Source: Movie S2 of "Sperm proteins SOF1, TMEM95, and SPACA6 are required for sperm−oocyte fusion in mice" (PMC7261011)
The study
The authors use CRISPR-Cas9 to delete testis-enriched genes in mice, among them Sof1 (also called Llcfc1), and examine male fertility, the sperm, and how the sperm interact with oocytes.

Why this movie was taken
It is part of the in vivo fertilization test of Sof1 mutant males. Hormone-treated females (B6D2F1 in the methods) were mated naturally with Sof1 del/del males of line em3, which carry a 1,039-bp deletion removing the coding sequence; the oocytes were collected and observed about 6 to 9 h after mating. Movie S1 is the same test with a second deletion line, em2. This is a single panel of several oocytes in transmitted light, with no fluorescent marker, so colour and brightness report no molecule. No control is shown. No clock or scale bar is visible in the frames supplied, and the frame interval is not stated. Focus differs between the first and last frames; whether the focus was moved deliberately is not stated.

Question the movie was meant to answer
What is the state of oocytes recovered after mating with these males, and where, if anywhere, are sperm seen relative to them?

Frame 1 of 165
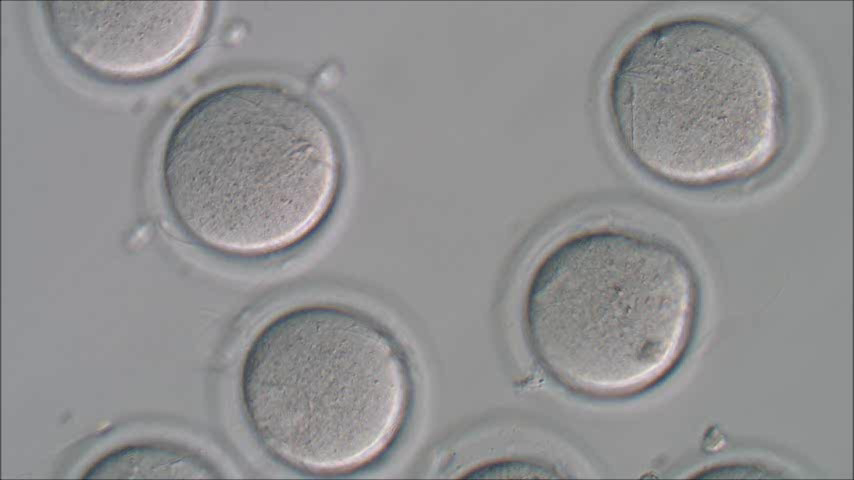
These are ovulated mouse oocytes recovered after mating, each a large cell inside its glycoprotein coat, the zona pellucida, with a narrow perivitelline space between coat and oolemma. The cumulus is largely gone, and the few small bodies outside the zonae are probably leftover cumulus cells or debris. Normally a sperm climbs the oviduct, crosses the zona, binds the oolemma (in mice through IZUMO1 on the sperm and JUNO on the egg) and fuses. Fusion triggers calcium oscillations, completion of meiosis with release of a second polar body, blocks to further sperm, and later two pronuclei. Mating with Sof1-deleted males asks which step fails, if any: reaching the egg, crossing the zona, or joining the oolemma.

The oocytes look intact, with evenly granular cytoplasm, and I see no convincing pronuclei or second polar body, although by 6 to 9 h after mating many normally fertilized eggs would be forming pronuclei. That suggests they are not activated, but a single focal plane can miss both structures. Fine, straight or curved lines over some oocytes, including the upper two complete ones, may be sperm tails inside the zona; a still frame cannot settle their depth or whether they move. The dark patch near one oocyte's cortex remains unidentified.

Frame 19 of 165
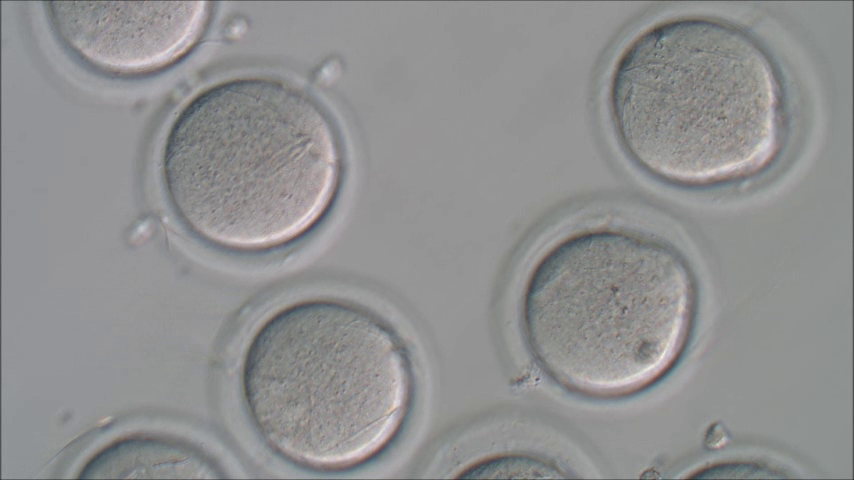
The oocytes themselves do not visibly change. They keep their outline and granular cytoplasm, and none extrudes a polar body or forms clear pronuclei. What emerges is evidence of living sperm around them. On the upper-left complete oocyte, faint lines strengthen into long, nearly parallel filaments converging on small bodies near the cortex, and a similar line appears across the oocyte below it. Their length and thinness fit sperm tails. The cytoplasmic granules keep nearly the same pattern and focus over most of the interval while the filaments shift and change spacing, so these are probably beating tails passing through the plane rather than still ones revealed by focus.

Several filaments over one egg would fit sperm that crossed the zona and gathered in the perivitelline space. In other fusion-deficient mutants, such as Izumo1-null, sperm accumulate there because no fusion sets up the egg's blocks. Here, though, tails on the outer zona could project over the egg in the same way, and heads are not resolved. Beside the lower-left edge of that oocyte's zona, another filament swings between pointing outward and lying across the coat while its base stays put, so at least one probable sperm remains outside, tethered and beating.

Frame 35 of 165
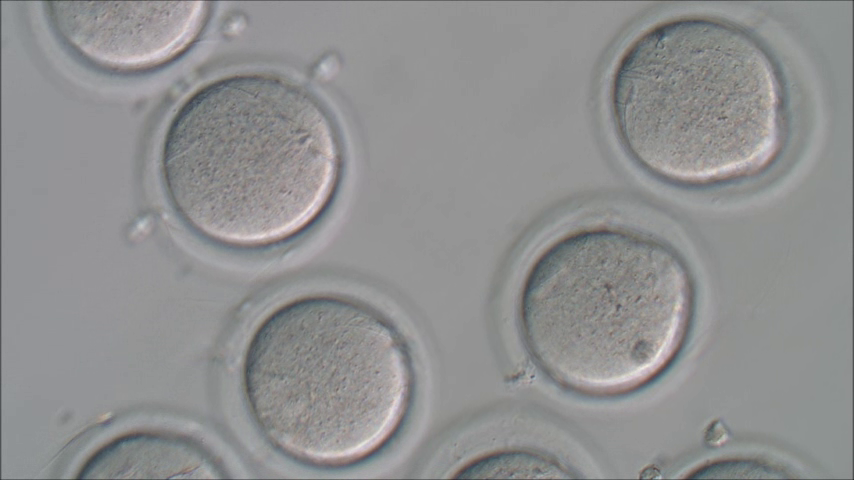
The oocytes still show no sign of activation: no polar body is extruded and no clear pronuclei appear. What changes is the shape and visibility of the sperm tails over them. On the upper-left complete oocyte, the converging filaments spread, close up and fade while the small bodies where they meet stay put, and a long arc near the upper cortex and a short line crossing the opposite margin remain. Tails also shift over the upper-right oocyte, where several converge near one edge, and the oocyte below the upper-left one loses its bright lower line as finer lines emerge. The granules of these eggs hold nearly the same focus, so the tails are probably beating with their heads held, though this does not show that they lie inside the zona. The small bodies are plausible sperm heads, but their shape is not clear enough to say.

Outside the upper-left oocyte's zona, the lower-left filament vanishes, returns and fades again while the small body beside it stays put. This is probably a tethered sperm beating its tail, which would mean that motile sperm reached the coat. None of this establishes whether sperm bind or fuse with the oolemma.

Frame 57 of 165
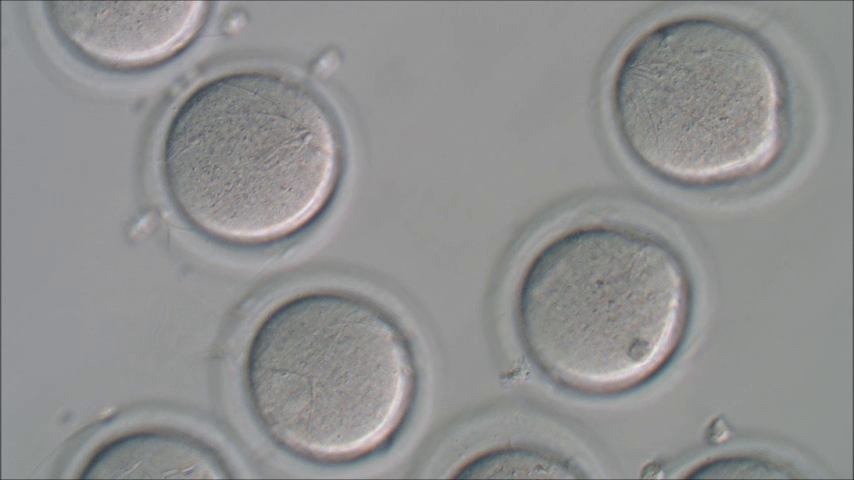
The oocytes still look unfertilized, with no polar body extruded and no clear pronuclei, but several now show more probable sperm tails. For most of the interval the tails over the upper-left oocyte and the one tethered at its lower-left zona keep changing shape while the eggs do not. At the end focus moves: cytoplasmic granules soften, most clearly in the right-central oocyte, while fine lines sharpen over the upper-left, upper-right and lower-central eggs. Tails that sharpen as the cytoplasm blurs probably lie over the egg surface rather than inside it. On the upper-left oocyte, lines again run toward the small bodies near the cortex, which makes these more plausible as sperm heads.

Most of the newly visible tails stay within the oocyte outlines, rather than spreading across the surrounding zona. This favours sperm in the perivitelline space, which would mean that Sof1-mutant sperm can penetrate the zona, though sperm on the zona directly above or below remain possible. The right-central oocyte shows few convincing tails in this plane, so sperm numbers may differ between eggs.

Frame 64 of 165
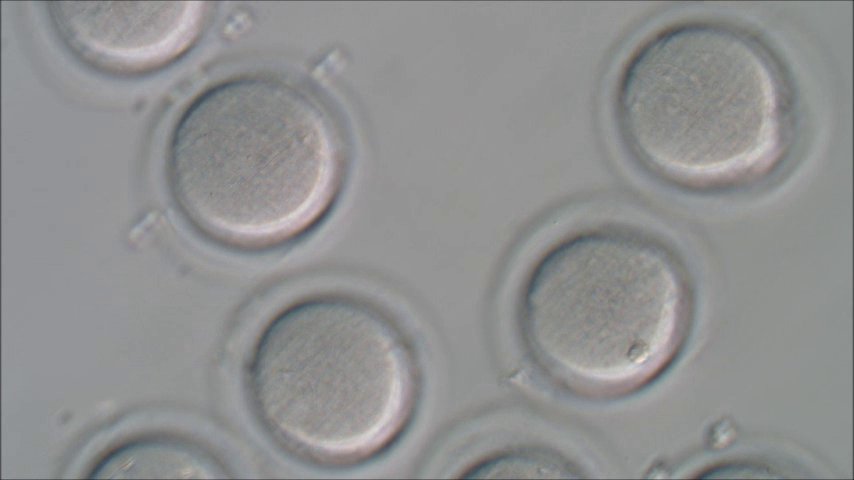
The oocytes still show no sign of activation, and this interval mainly bears on where the sperm lie. In the upper-left oocyte, focus passes through a close-set bundle of nearly parallel probable tails that ends at small pointed bodies near the cortex. This strengthens the reading of clustered sperm with their heads together. The bundle lengthens and sharpens as the cytoplasmic granules soften, then fades along with the arc above it. The tails keep their common direction but the spacing between them changes from frame to frame, so these sperm are probably held at their heads with tails still moving, rather than swimming freely; the moving focus could add to the change.

As the tails fade, no new set sharpens over the egg. That fits sperm just outside the oolemma, in the perivitelline space, although focus may not have reached the outer zona. The filament beside the zona also vanishes, but with focus moving this adds nothing to the earlier evidence of beating. The dark cortical patch in the right-central oocyte turns bright and refractile, which fits a vacuole or inclusion better than a pronucleus.

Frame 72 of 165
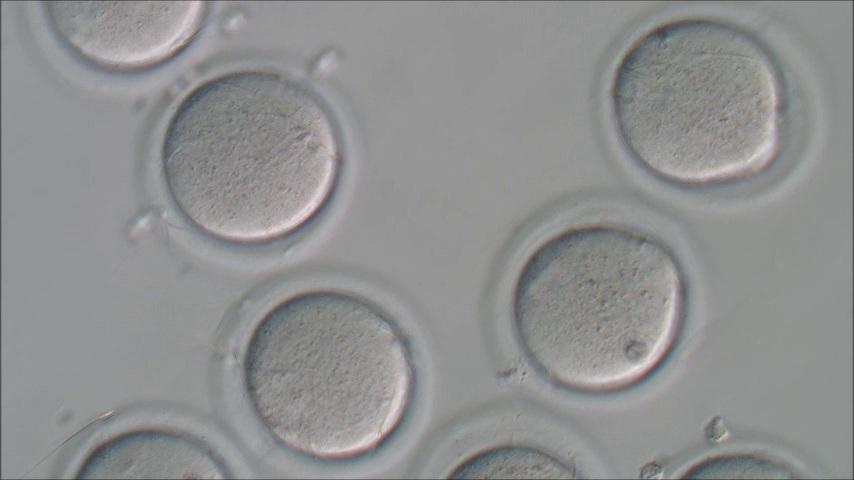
The oocytes still show no polar body extrusion or clear pronuclei, and the same groups of probable sperm return as focus moves back through the egg surface. In the upper-left oocyte, the parallel tails and the small bodies at their end reappear in the same place, then partly fade as the cytoplasmic granules sharpen. Tails that sharpen before the granules in this direction, and after them in the other, probably lie just over the oolemma. The heads and common direction are unchanged but the tails now run closer together, which suggests sperm held at one site with tails still moving, though not whether they are bound or only confined by the zona. Fine tails also emerge over the upper-right oocyte, while the right-central one again shows mainly granules.

By the bottom-left oocyte, a long filament now runs outward from a bright, head-like body at the outer zona. This is probably a sperm attached to the coat, so some remain outside while others appear to have crossed. The right-central inclusion darkens again, so its earlier brightening was a focus effect.

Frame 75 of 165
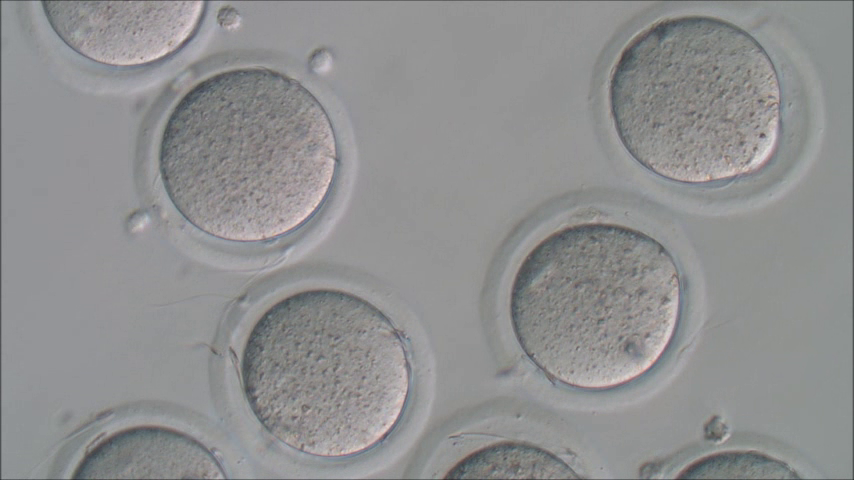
The oocytes still look unactivated, and this is now better supported: focus settles near their midplanes, where pronuclei should be easiest to see, and the granular cytoplasm shows none. The right-central inclusion blurs without resolving into a nucleus. No clear second polar body appears. The textured patch in that oocyte's perivitelline space could be a degenerating first polar body, but this is a guess.

The oolemma now has a crisp edge, separating egg, perivitelline space and zona side by side. Dark, curved filaments lie between coat and oolemma at the left margin of the lower-central oocyte, with similar ones beside the two bottom oocytes to its left and right. If they are sperm tails, this is the strongest evidence so far that Sof1-mutant sperm cross the zona, since overlap from above matters less at the egg's edge. Together with unactivated eggs, this points to a block at oolemma binding or fusion, but cannot distinguish them. Finer filaments also extend outside the lower-central and right-central zonae, so other probable sperm remain on or within the coat.

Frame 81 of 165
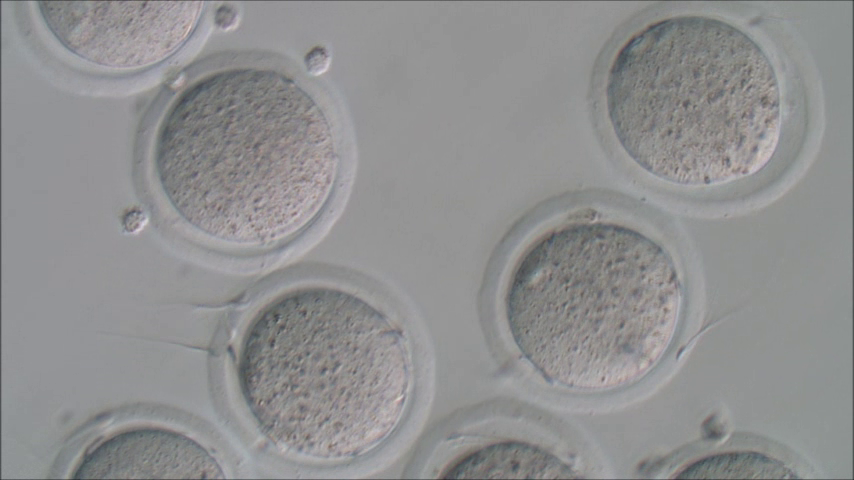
Sperm at the outer coat now come into view, and some appear to be held there by their heads. Beside the lower-central oocyte, probable tails fan outward from small dark bodies at the zona's edge. One tail swings between shallow and steep angles over neighbouring frames while its base stays put. That is probably beating by a tethered sperm, although focus shifts could contribute.

At the right-central oocyte's zona, a filament runs from a dark, head-like body apparently within the coat to well outside it, and its outer end changes angle. This fits a sperm partway through the zona, or one stuck on its surface above or below. The lower-central egg's left margin differs: there an elongated dark body lies at the inner face of the coat and its tail runs along the oolemma, separated from the outer sperm by the zona's full thickness. This is probably a sperm that has already crossed.

The oolemma edges soften as granules at another depth sharpen, and this plane too shows no pronuclei or clear second polar body. Motile sperm thus probably reach and cross the coat, while the eggs still look unactivated.

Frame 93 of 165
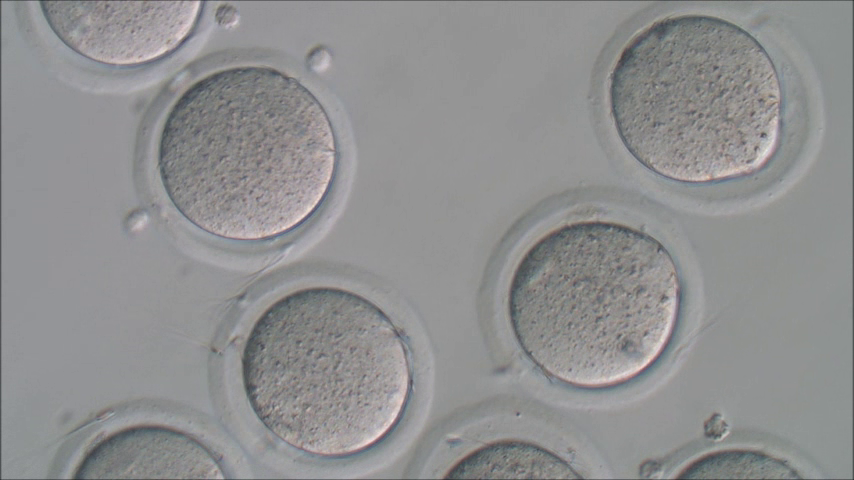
Sperm outside the eggs are alive. At the left zona of the lower-central oocyte, probable tails change angle from frame to frame while their bases stay put and the same cytoplasmic granules stay in view for most of the interval. That removes most of the doubt about focus and makes beating by sperm tethered to the coat the best explanation. Just inside, the body beneath the zona changes from long and pointing down the margin to a compact hook, so that sperm may be bending too, although focus also shifts here.

Focus then moves back toward the egg midplanes and the oolemma sharpens. At the upper-right margin of the same oocyte, a small dark body and fine filaments become distinct in the narrow gap beside the oolemma. These are probably sperm in the perivitelline space, separate from those at the left margin. Contact, binding and fusion with the membrane still cannot be told apart.

Newly sharp filaments along the zona toward the upper-left egg suggest further sperm on the coat. The cytoplasm still shows no clear pronuclei, and no second polar body is evident.

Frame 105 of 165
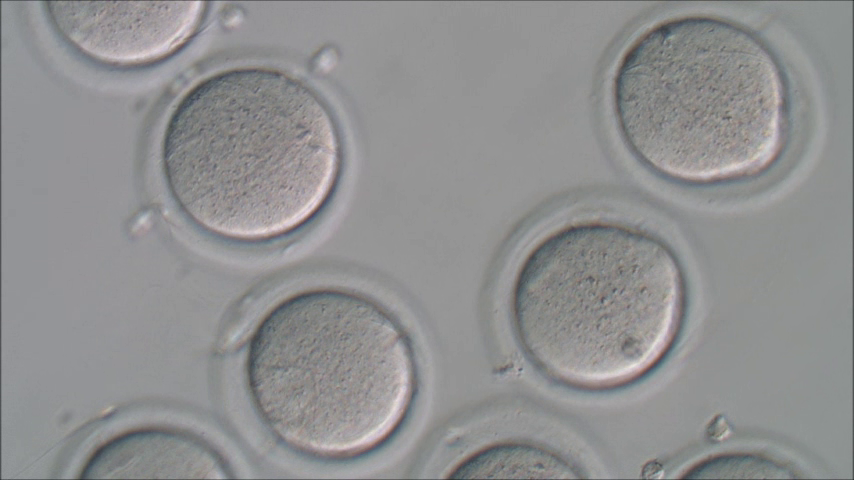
A sperm beneath the zona now appears to bend its tail the other way. At the lower-central oocyte's left margin, the hooked body stays at the inner face of the coat while a filament rises from it up the gap beside the oolemma, opposite to its earlier direction. Focus moves as this begins, but the filament keeps changing after focus has steadied, so the sperm is probably alive.

Another tethered sperm moves at the outer coat. On the lower-left zona of the upper-left oocyte, a tail hooks out, points away from the egg, swings across the zona and fades, while its base stays beside the same small body. The cytoplasmic granules change little during most of this, so beating explains it better than focus.

Focus then returns to the egg surface, where small, probable sperm heads persist near the opposite cortex and faint parallel tails reappear across the egg. In the right-central oocyte, the inclusion gains a rounder outline as granules soften, placing it near the surface. It could be a vacuole or an overlying polar body, though an early pronucleus is not fully excluded. The other eggs still show no pronuclei.

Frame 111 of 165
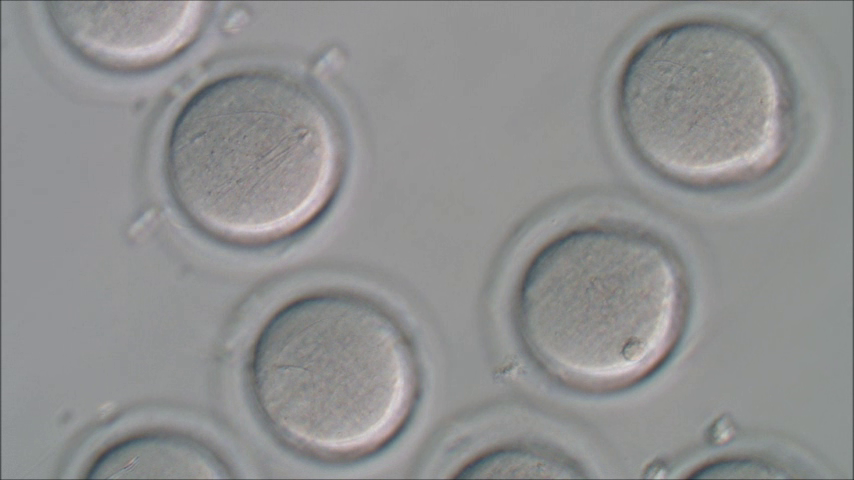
The eggs still give no sign of activation, while the sperm group over the upper-left oocyte comes into its clearest view yet. As focus climbs from the granular cytoplasm to the egg surface, four or so close-set tails sharpen, running to small bodies near the cortex, with a long arc above them. A separate small body with a short tail-like line shows near the opposite margin, so this egg probably holds several sperm. The tails keep their common direction but change spacing over neighbouring frames, while the tethered sperm at the lower-left zona swings its tail from pointing outward to lying along the coat. Sperm near the egg thus seem held at their heads with tails still moving, as if they crossed the zona without fusing, but membrane binding remains unproven.

A sharply bent tail comes into view over the lower-central oocyte, and fine tails sharpen over the upper-right and bottom-left ones, so the pattern probably extends to several eggs.

The right-central inclusion is now crisp and round in this surface plane, which favours a superficial vacuole or overlying polar body over a pronucleus.

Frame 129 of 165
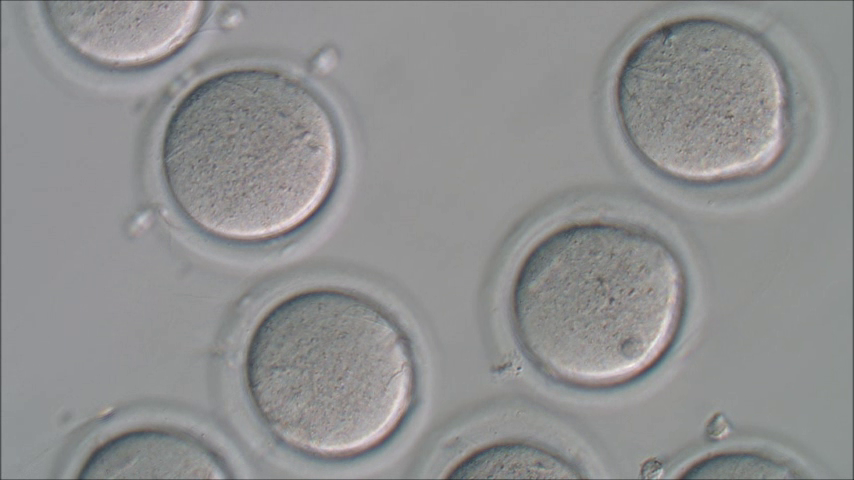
Sperm on the upper-left oocyte are probably beating while they lie along its curved surface. Focus stays near the top of the egg at first, and during this time the tails of the bundle draw together, separate and bend, although the small bodies at their end hardly move and the cytoplasm around them changes much less. This resembles sperm held by their heads with tails still active. Focus then sinks into the granular cytoplasm. The tails fade first over the egg's centre, while parts nearer the cortex, including the small probable heads, stay visible longer, and fine lines emerge at the upper margin. Tails draped over the oolemma would disappear in this order, which supports sperm in the perivitelline space, though sperm on the inner zona would follow a similar curve.

The sperm tethered at the lower-left zona keeps changing its tail angle. Small bodies and lines also appear near the upper-right oocyte's cortex.

Granules now fill the eggs without clear pronuclei, and no second polar body is evident. The right-central inclusion softens as deeper cytoplasm sharpens, again favouring a superficial position.

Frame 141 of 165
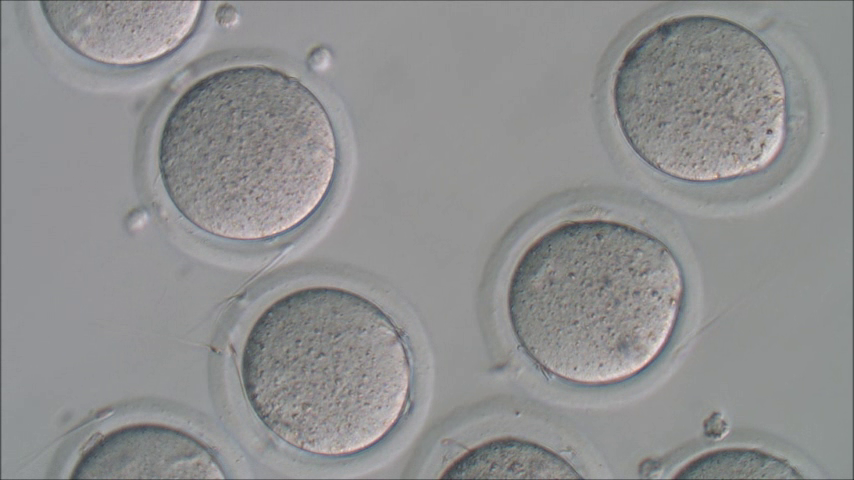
Sperm at two stages of the journey now share one plane at the lower-central oocyte. As focus sinks to the egg midplane, a probable sperm head sharpens at the left outer zona with tails reaching into the medium. Just inward, a second small body lies near the inner zona, and a dark filament runs from it down along the oolemma. This is probably a sperm in the perivitelline space; its tail ran up the margin when last seen in a nearby plane, so it has probably swung round since. Fine filaments also follow the oolemma at the upper-right margin, and similar ones lie beneath the right-central egg's zona. In the bottom-central egg a hooked, head-like body sits just inside the coat with its tail crossing to the oolemma. Sof1-mutant sperm therefore probably cross the coat in several eggs, while others remain outside.

The midplanes still show granular cytoplasm without clear pronuclei, and no second polar body is evident. The right-central inclusion fades to a smudge here, which again places it near the surface. The failure thus looks later than zona penetration, but binding and fusion remain indistinguishable.

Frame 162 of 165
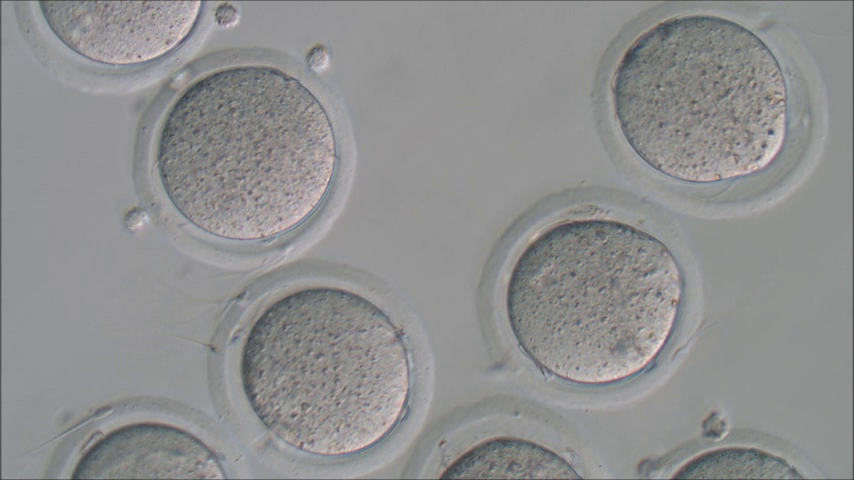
Sperm beneath the zonae of at least two oocytes now appear to be alive and moving. At the lower-central egg's left margin, a probable tail first runs down along the oolemma. It then folds up beside the small body, which looks looped and dark, and reopens the opposite way, running up along the egg. The granules hold steady focus throughout, so this is probably one sperm turning its tail in the perivitelline space, although two sperm passing in and out of view could look similar. The body stays at the inner face of the zona, so it may be held there rather than at the oolemma.

In the right-central egg, a dark body appears in the narrow gap beside the oolemma and slides along it in steps, covering about a tenth of the egg's circumference while the egg's outline stays still. This is probably a sperm head moving freely beneath the coat, and it passes inside a sperm still tethered to the outer zona.

Mouse sperm stop moving around the time of fusion (PMC11560130), so continued movement suggests these have not fused. Outside, tethered tails keep changing angle. The eggs still show no clear pronuclei or second polar body, consistent with failure at oolemma binding or fusion.

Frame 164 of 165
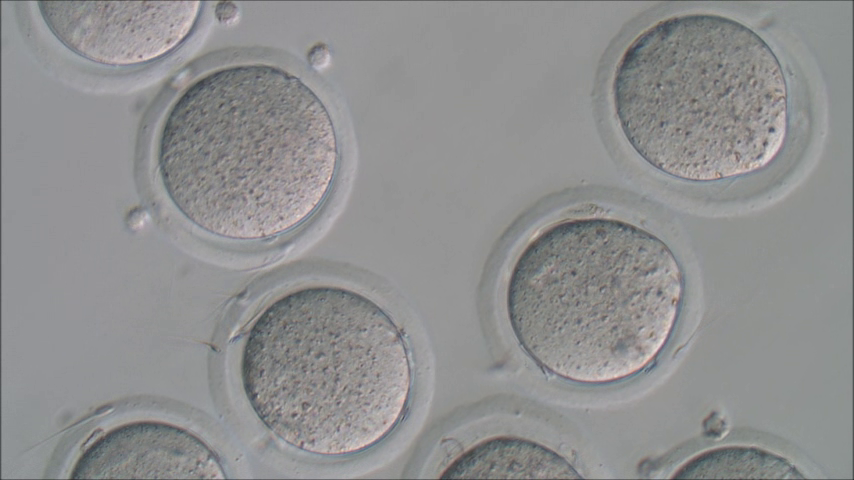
The sperm beneath the zona at the lower-central oocyte's left margin probably keeps moving. From the same small body, a dark filament reappears and extends up the narrow gap beside the oolemma, while that egg's granules change little. The filament now looks doubled, which could be one tail bending or two sperm lying together. Either reading keeps at least one probable sperm, apparently motile, inside the coat. In the bottom-central egg, a tail beneath the zona changes from hanging down to arching over while its hooked head stays at the inner face of the coat, so a sperm there is probably beating too. The dark body in the right-central egg pauses beside the oolemma where it had arrived.

Just outside the lower-central egg, one of the tethered sperm swings its tail from pointing outward to slanting down along the zona, while the neighbouring head stays anchored.

The eggs still show no clear pronuclei or second polar body. With sperm on both sides of the coat, failure of Sof1-mutant sperm at oolemma binding or fusion remains the best explanation; telling these apart would need zona-free eggs and a fusion assay.

